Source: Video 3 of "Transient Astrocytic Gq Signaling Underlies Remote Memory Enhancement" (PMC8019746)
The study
The authors made transgenic mice whose astrocytes express Optoα1AR-EYFP, a blue-light-activated Gq-coupled receptor, and test what brief astrocytic Gq signalling does to cortical neurons and behaviour. The receptor needs 9-cis-retinal, injected about 40 min before imaging.

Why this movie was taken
To monitor neurons around one light stimulus. It is two-photon imaging of layer 2/3 somatosensory cortex in an awake, head-fixed mouse of the "strong" line (identified from the text). Neurons express the red calcium indicator jRGECO1a (brighter when calcium rises). Upper left: static image, Optoα1AR-EYFP green, jRGECO1a red; the white rectangle marks the analysed area; scale bar 100 µm. Upper right: jRGECO1a F/F0 movie in pseudocolour (no colour scale visible), with the same rectangle at the start and a clock from -60 to about 120 s. Bottom: F/F0 traces of five somata; scale 50 % and 15 s. Blue LED light (1 mW, 1 s, through the objective) is given at 0–1 s, shown as a blue screen; the blue vertical bar marks it on the traces. Acquisition was 5 Hz.

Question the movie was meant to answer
Does neuronal calcium activity differ before and after the LED light, and if so how, when and where in the field?

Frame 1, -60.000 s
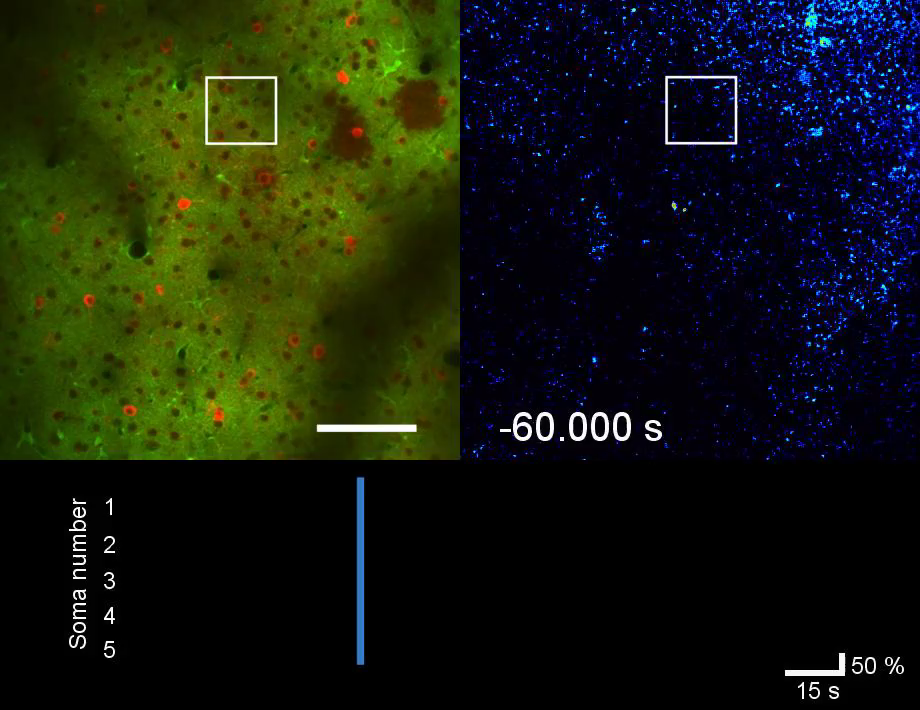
Astrocytes here carry Optoα1AR-EYFP on fine processes that fill the neuropil almost continuously, leaving neuronal somata as dark, rounded gaps and vessels as darker holes. Two EYFP-poor patches, each about the size of one astrocyte's territory, are probably astrocytes that lack the receptor. Neurons express jRGECO1a unevenly: a few somata are strong, often ring-shaped because the indicator is largely excluded from the nucleus, while many others are dim.

Normally, noradrenaline released during arousal activates astrocytic α1-adrenoceptors. Gq then drives phospholipase C to make IP3, which releases calcium from the endoplasmic reticulum over seconds. In other studies, such signals altered neuronal firing through transmitter or purine release, or through potassium uptake. The one-second flash will switch on this pathway, with retinal as the chromophore, and jRGECO1a will report any neuronal consequence. It does not report the astrocytic calcium itself.

One minute before light, the neuronal network looks mostly quiet. Most of the field, including the analysed square, lies near baseline. Two tiny central hotspots may be active processes, and weak signals coincide with a couple of strongly labelled somata. The dense speckle along the side with the EYFP-poor patches may be weak regional neuropil calcium or ratio noise where baseline fluorescence is low; one frame cannot separate them. The soma traces have not begun.

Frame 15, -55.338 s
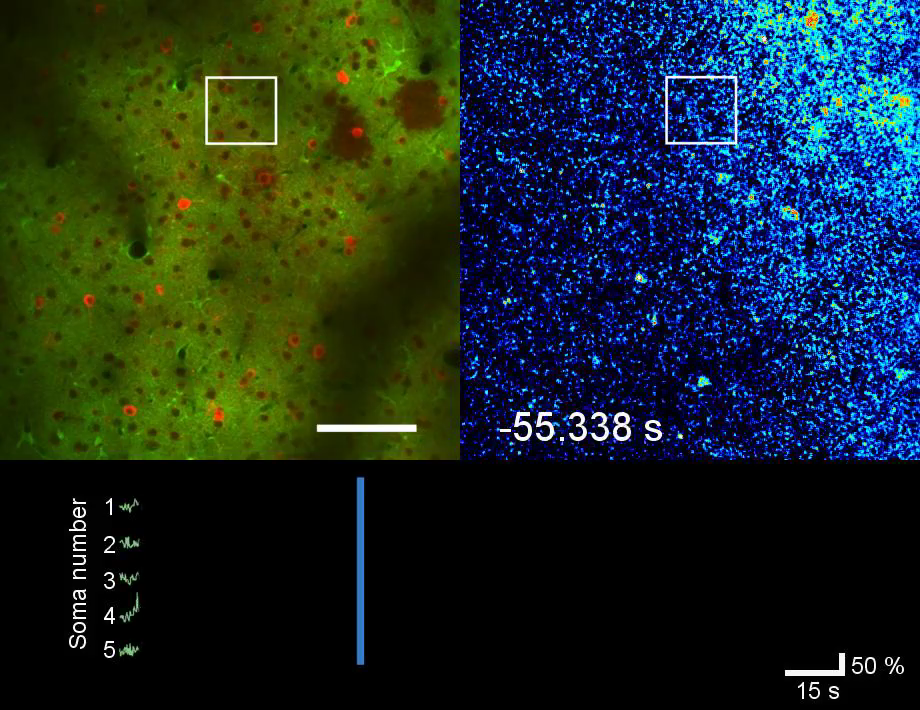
The cortex now produces a spontaneous burst of network activity, well before any light reaches Optoα1AR. For the first few seconds only isolated neurons fired: one soma flared at about -59.3 s and had largely faded a second later, as expected for a brief spike burst in sparsely firing layer 2/3. From about -56 s jRGECO1a rises across the neuropil, and by -55.3 s it spans much of the field, strongest around the EYFP-poor patches and weaker in the analysed square. Several scattered somata light up with it, and soma 4 climbs by roughly 50 %, while the others change little.

Neuropil calcium mostly reflects axons and dendrites, so a shared input, perhaps from whisking, movement or arousal, probably recruited many processes but brought only some neurons to fire. Brain motion could add to the diffuse part. The weak speckle on this same side faded after -60 s and returned much stronger, which favours fluctuating neuropil calcium over fixed ratio noise.

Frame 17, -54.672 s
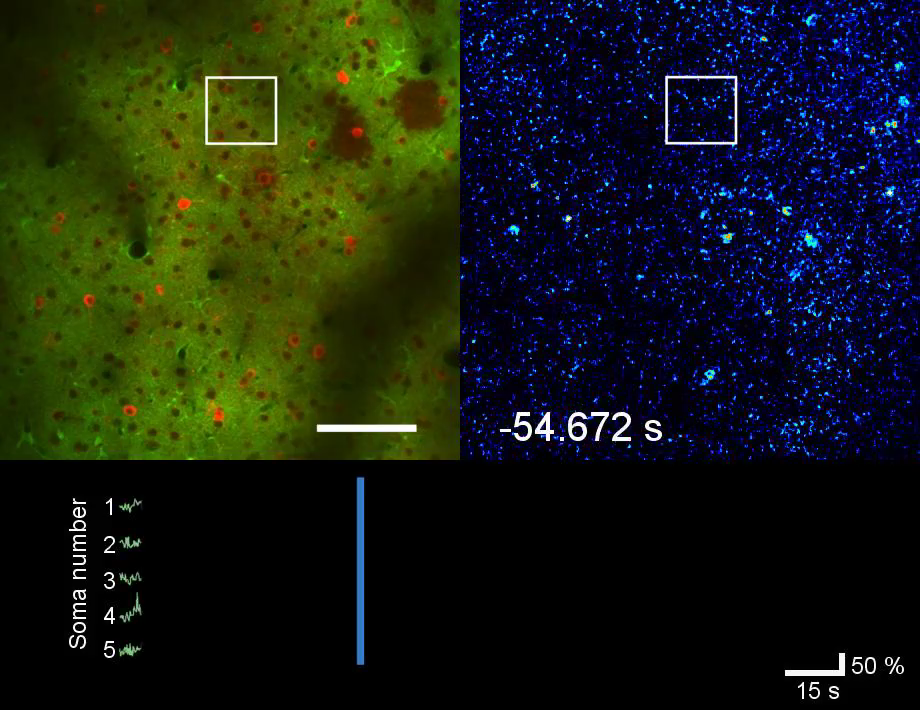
The burst ends almost as quickly as it began: neuropil calcium falls steeply within a third of a second and is close to baseline by -54.7 s, with a weak remnant on the side where it was strongest. The shared drive has probably stopped, leaving pumps and exchangers to clear calcium from axons and dendrites. So fast and broad a fall also fits brain tissue settling back into focus, so motion remains a possible contributor.

Single neurons outlast the network event and do not follow it in step. One soma far from the analysed square still shows a ring of cytoplasmic calcium, while at least two central somata become distinct only as the diffuse signal fades, one by -55.0 s and another by -54.7 s. They probably fired late, although the earlier background could have masked them. Soma 4 drops well below its peak, and the analysed square is quiet again. Subsecond episodes like this belong to the unstimulated baseline against which any light effect must be judged.

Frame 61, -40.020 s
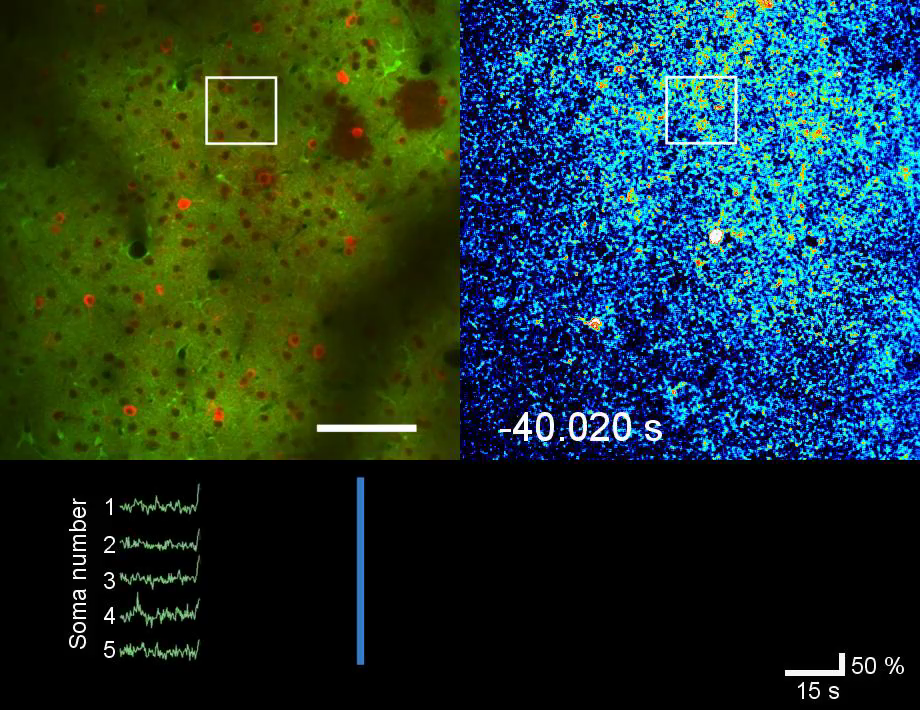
The cortex enters a second and larger spontaneous burst, 40 s before light, so Optoα1AR cannot have been activated by the LED. For about 12 s after the first event the network stayed mostly quiet, with scattered somata active briefly and one weak diffuse rise near -45 s that had faded by -42.4 s.

Now jRGECO1a rises across most of the neuropil, including the analysed square, and all five somata climb together by roughly 25–50 %. The first burst had raised mainly soma 4. A shared input, perhaps from movement or arousal, probably recruits this local population more fully. Two neurons stand out as saturated; one was already active at -42.4 s, so its firing at least began before the current surge.

Motion may add to the signal: one strongly labelled soma drops below its surroundings with a bright rim beside it, as a small shift would produce. Some of the apparent synchrony could therefore be neuropil contamination or displacement.

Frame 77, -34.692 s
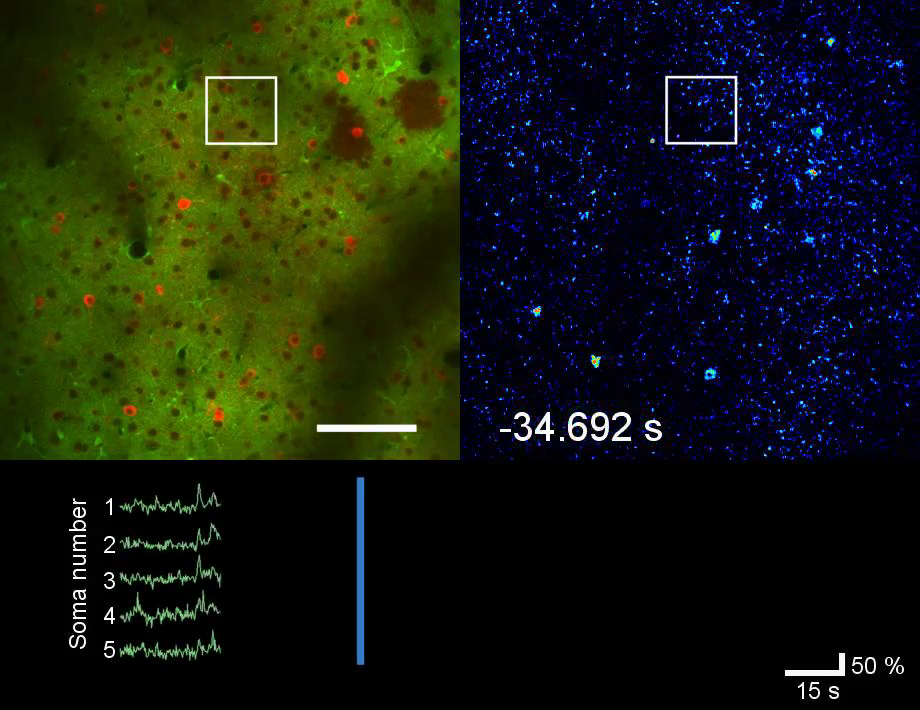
The cortex ends the large burst within about a second, then produces another, more regional one, still long before the LED. By -39.0 s neuropil calcium is near baseline. From about -38.4 s it rises again on the side with the EYFP-poor patches, surges to a peak near -36.7 s with several somata, and stays weaker elsewhere. The shared input has probably returned but engages this part of the network most strongly; uneven labelling or tissue shift could exaggerate the gradient.

The five somata do not simply repeat their first response. Somata 1 and 3 rise less, soma 2 rises more, and soma 5 has its largest peak so far. Soma 4 peaks near -39 s, when the neuropil has already fallen, so contamination alone cannot explain the traces.

By -34.7 s the diffuse signal is gone, leaving scattered active somata. One that had saturated at -40 s faded and is active again, suggesting renewed firing rather than slow calcium clearance.

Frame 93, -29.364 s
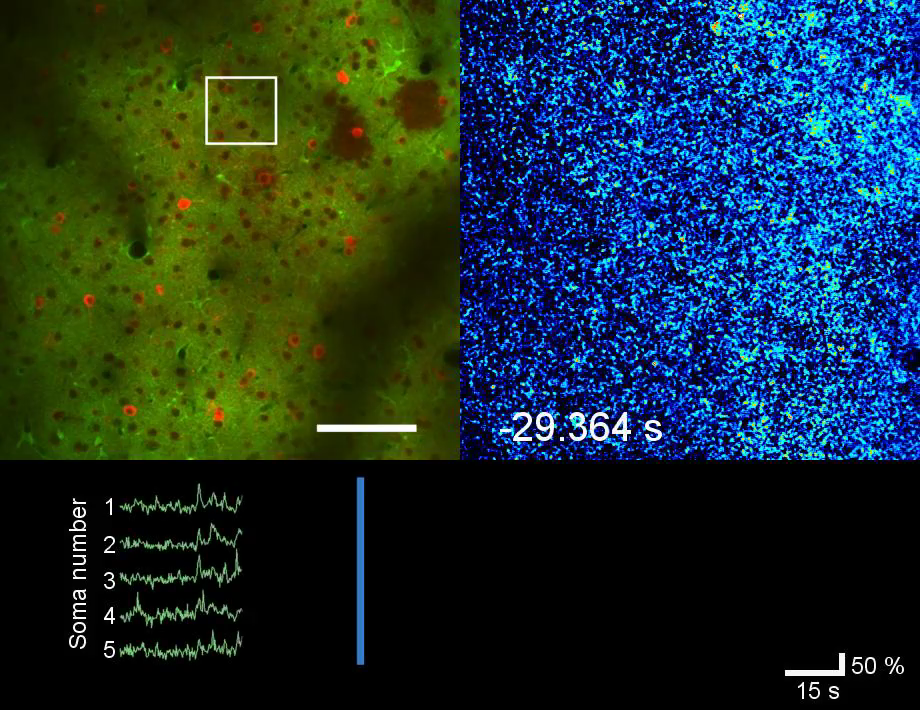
The cortex keeps producing bursts about every 3–4 s, so half a minute before the LED can stimulate Optoα1AR the neurons are in a markedly active phase. A brief burst near -33.7 s lights neuropil and several somata, including one in the analysed square, but has collapsed by -33.0 s. The network then stays mostly quiet until jRGECO1a rises again by -30.4 s, first on the side with the EYFP-poor patches, and spreads across the field by -29.4 s.

Neurons join this last event in sequence. Soma 3 spikes by well over 50 % near its onset and then falls, while somata 2 and 5 rise as the diffuse signal grows. A soma beside the square saturates early and is no longer distinct a second later. Shared input probably drives processes widely while firing passes between neurons, perhaps in a period of movement or arousal. Since few cell bodies stand out at -29.4 s, tissue displacement could contribute to the diffuse rise. The recurring gradient favours a regional bias, though uneven labelling could also produce it.

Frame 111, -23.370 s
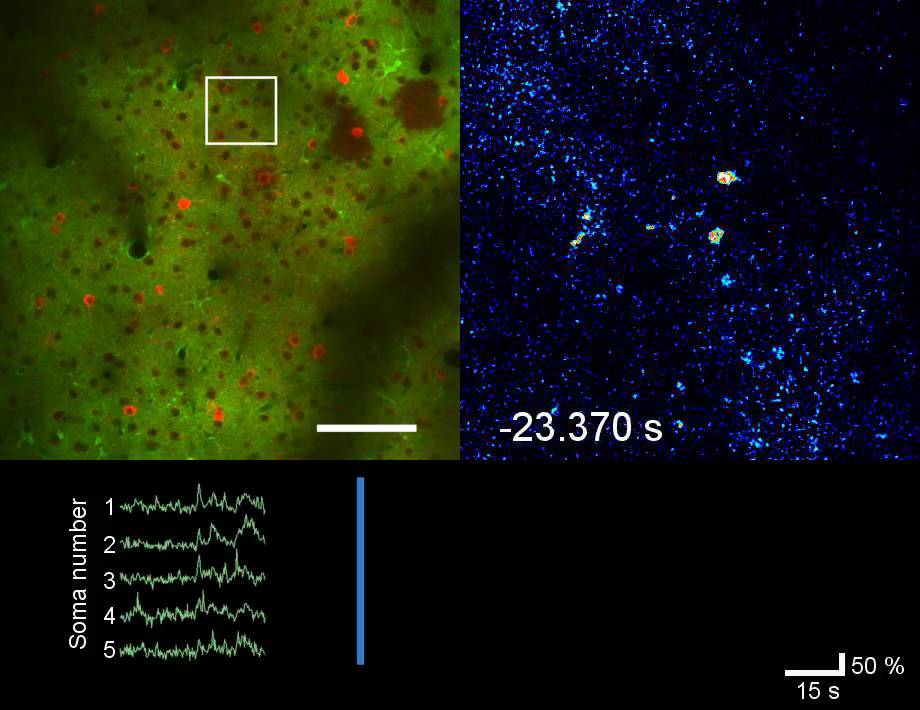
The cortical network carries its burst to a peak, then quiets, leaving sustained firing in a few neurons more than 20 s before Optoα1AR is stimulated. Neuropil calcium is highest near -28.4 to -28.0 s, with several somata now distinct, then drops sharply by -27.4 s and, after a weak regional rise near -24.4 s, is almost absent over much of the field by -23.4 s. At about 3 s, this event outlasts the earlier subsecond bursts, so brief tissue displacement is less likely to explain all of it.

Soma 2 makes its largest rise so far, about 60–70 %, and stays elevated for several seconds; the other numbered somata rise less, and all five are falling back by the end. The dark zone around a penetrating vessel widens from about -29 s and stays wide after the neuropil has fallen, as an activity-coupled dilation would, though tissue shift is not excluded.

Outside the square, one neuron stays near saturation from -26.4 s and a neighbour peaks later, around -25 to -24 s, then dims. They probably fire repeatedly after the shared input has faded, although slow calcium clearance and jRGECO1a decay prolong the signal. An elongated active structure near the vessel may be a dendrite.

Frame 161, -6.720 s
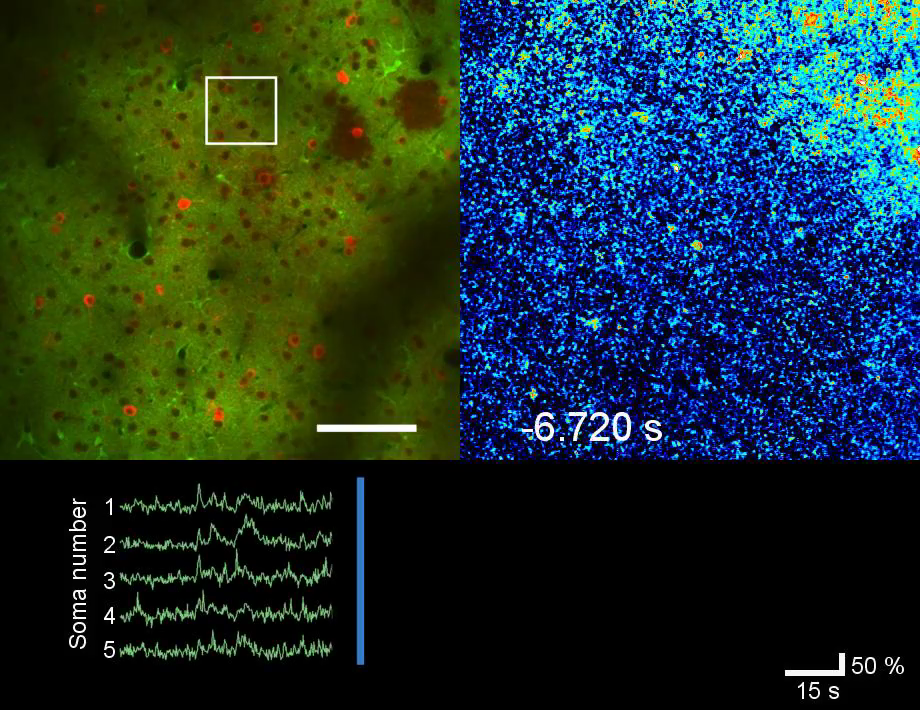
The cortical network stays intermittently active, with brief regional rises every few seconds, and then builds a run of larger bursts just before Optoα1AR will be stimulated. The two persistently active neurons outside the square have lost their signal by -20.7 s, but one flares again at -20.0 s as weak neuropil calcium returns, so it probably fired anew. Further rises come at -18.4 and -13.7 s, the latter nearly as strong across the field as the first burst near -55 s. The quietest pause, around -12.4 s, lasts only a couple of seconds.

Somata 1, 4 and 5 peak together by about 35 % with the rise near -14 s, as shared input would produce, whereas soma 3 peaks alone by nearly 50 % near -8 s, so these cells still fire partly independently. At -9.7 s neuropil calcium surges over the centre and the side away from the EYFP-poor patches, then collapses within about 0.7 s. At -6.7 s it returns strongest around those patches, so successive bursts favour different parts of the network. Renewed shared input, perhaps with arousal or movement, is probable, though tissue motion could contribute.

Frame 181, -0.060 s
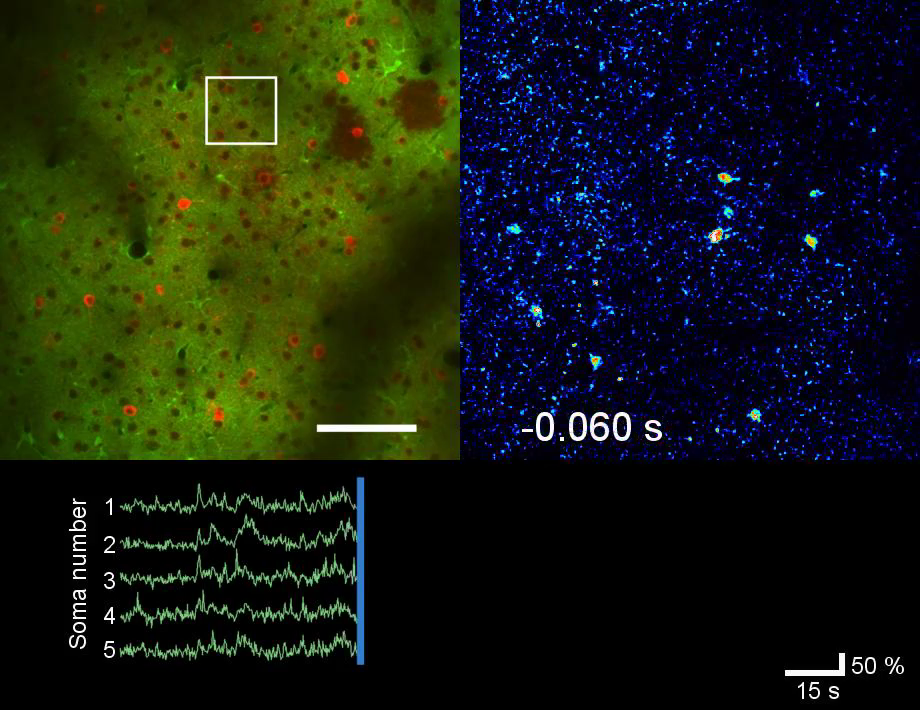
The cortical network finishes its longest burst so far and falls quiet just before the LED, so Optoα1AR will be activated in a lull, not during ongoing widespread activity. Neuropil calcium spreads across nearly the whole field by -5.7 s, then withdraws toward the side with the EYFP-poor patches by -3.4 s and is almost gone by -1.1 s. Soma 2 builds to roughly 60 % above its quiet level and is still about 30 % up near -0.7 s; soma 3 spikes repeatedly, by about 50 %, most recently near -1 s, and the others have largely fallen back.

Neurons beside the analysed square again outlast the shared input. Of two saturated at -3.4 s, one remains active to -0.1 s while its neighbour has faded; another nearby reaches saturation only at the end, so it probably fired late. The dark zone around a vessel widens about a second after the neuropil surge and persists as that fades. The delay suits dilation, though tissue shift could do the same.

Because this quieting precedes the flash, low activity immediately afterwards would not by itself show an astrocytic effect.

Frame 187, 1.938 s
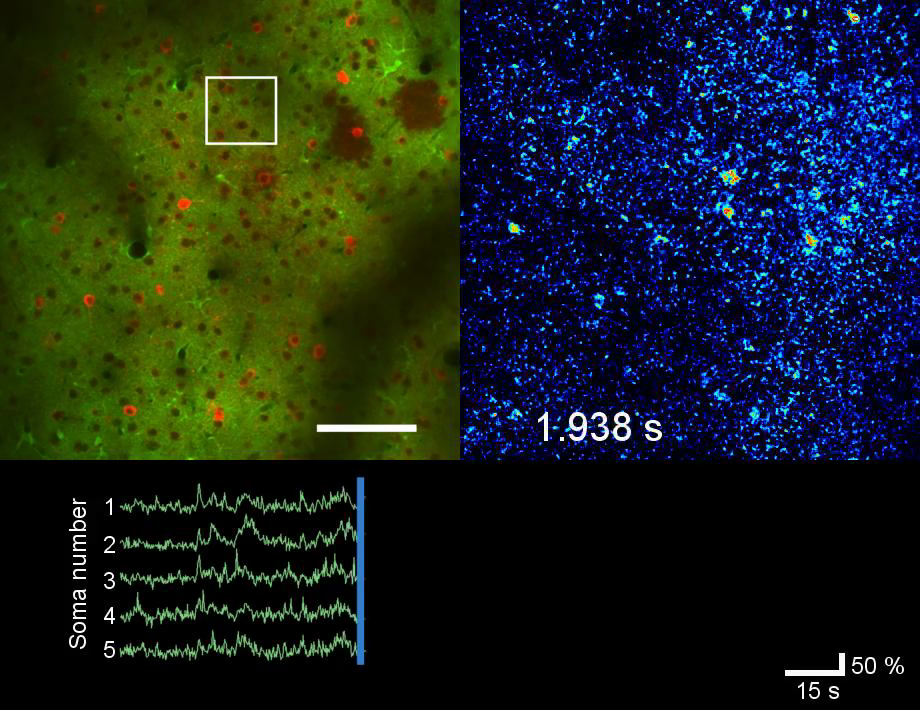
The one-second flash has now stimulated Optoα1AR, so astrocytes have probably begun making IP3, but the neurons show no distinct response within the first second after light-off. No neuronal activity is shown during the flash itself. By 1.6 s jRGECO1a is weakly raised in the neuropil, and by 1.9 s the signal is strongest on the side with the EYFP-poor patches and low elsewhere. Spontaneous bursts had the same regional bias, so this looks like another modest shared input, perhaps arousal from seeing the light. Blue light can also photoactivate jRGECO1a, but a regional rise still growing after light-off does not fit a simple fading artefact.

Individual neurons go separate ways. The saturated neuron near the analysed square has lost its signal, so it probably stopped firing, while its weakly active neighbour brightens. Another nearby neuron dims, then brightens again by 1.9 s. The square contains no strongly active soma, and the traces extend too little past the light to judge. Astrocytic effects needing seconds may still follow.

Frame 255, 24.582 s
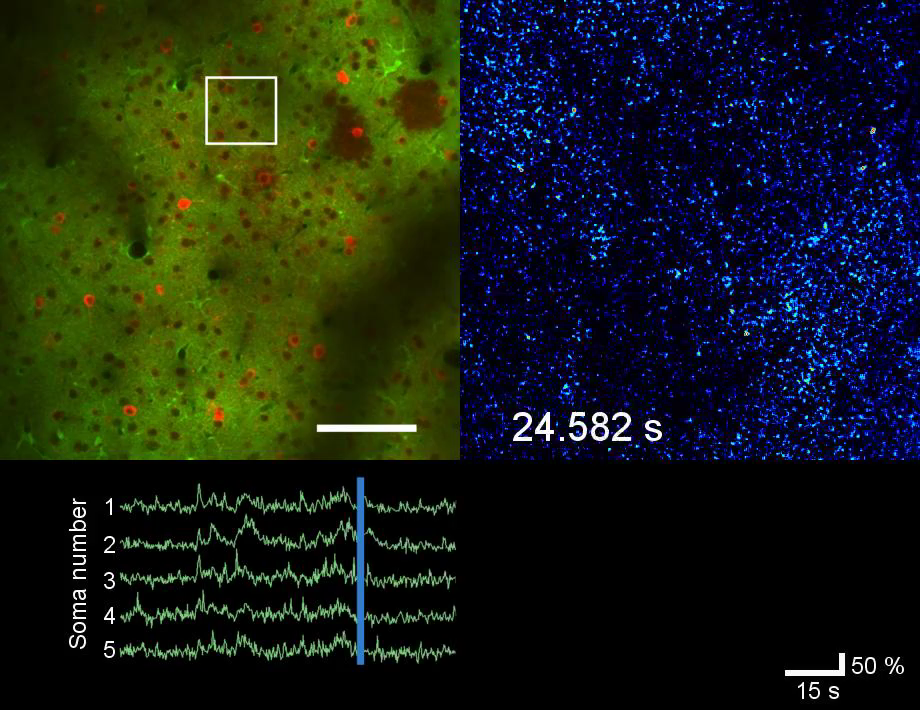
The cortical network falls within about 5 s of the flash into the deepest quiet so far, as expected if astrocytic Gq signalling were now suppressing neurons. The weak rise after light-off fades by about 4 s, strongly active neurons near the square by 5.6 s, and diffuse jRGECO1a signal stays almost absent to about 15 s, alike in receptor-rich tissue and the EYFP-poor patches. No pre-light pause was as long or as complete.

The five somata quiet too: soma 2 stays up by about 35 % until 3 s and then declines, soma 3 spikes once, soma 5 peaks by about 30 % near 5 s. From 5 to 15 s their mean lies about 4–5 % below the quiet pre-light level. Firing is not abolished, because one neuron outside the square is active at 13.3 and 16.9 s. A faint diffuse rise comes at 15.6 s and a stronger regional one, with several somata, at 21.9 s, so the deepest quiet is already ending.

The timing suits Gq signalling: in a companion recording under the same 1 mW, 1 s light, calcium rose in receptor-bearing astrocytes from about 2.5 s and spread widely by 5 s. Adenosine from released ATP or potassium uptake could reduce excitability. Neither is measured, and chance, lower arousal, bleaching or focus shift remain possible.

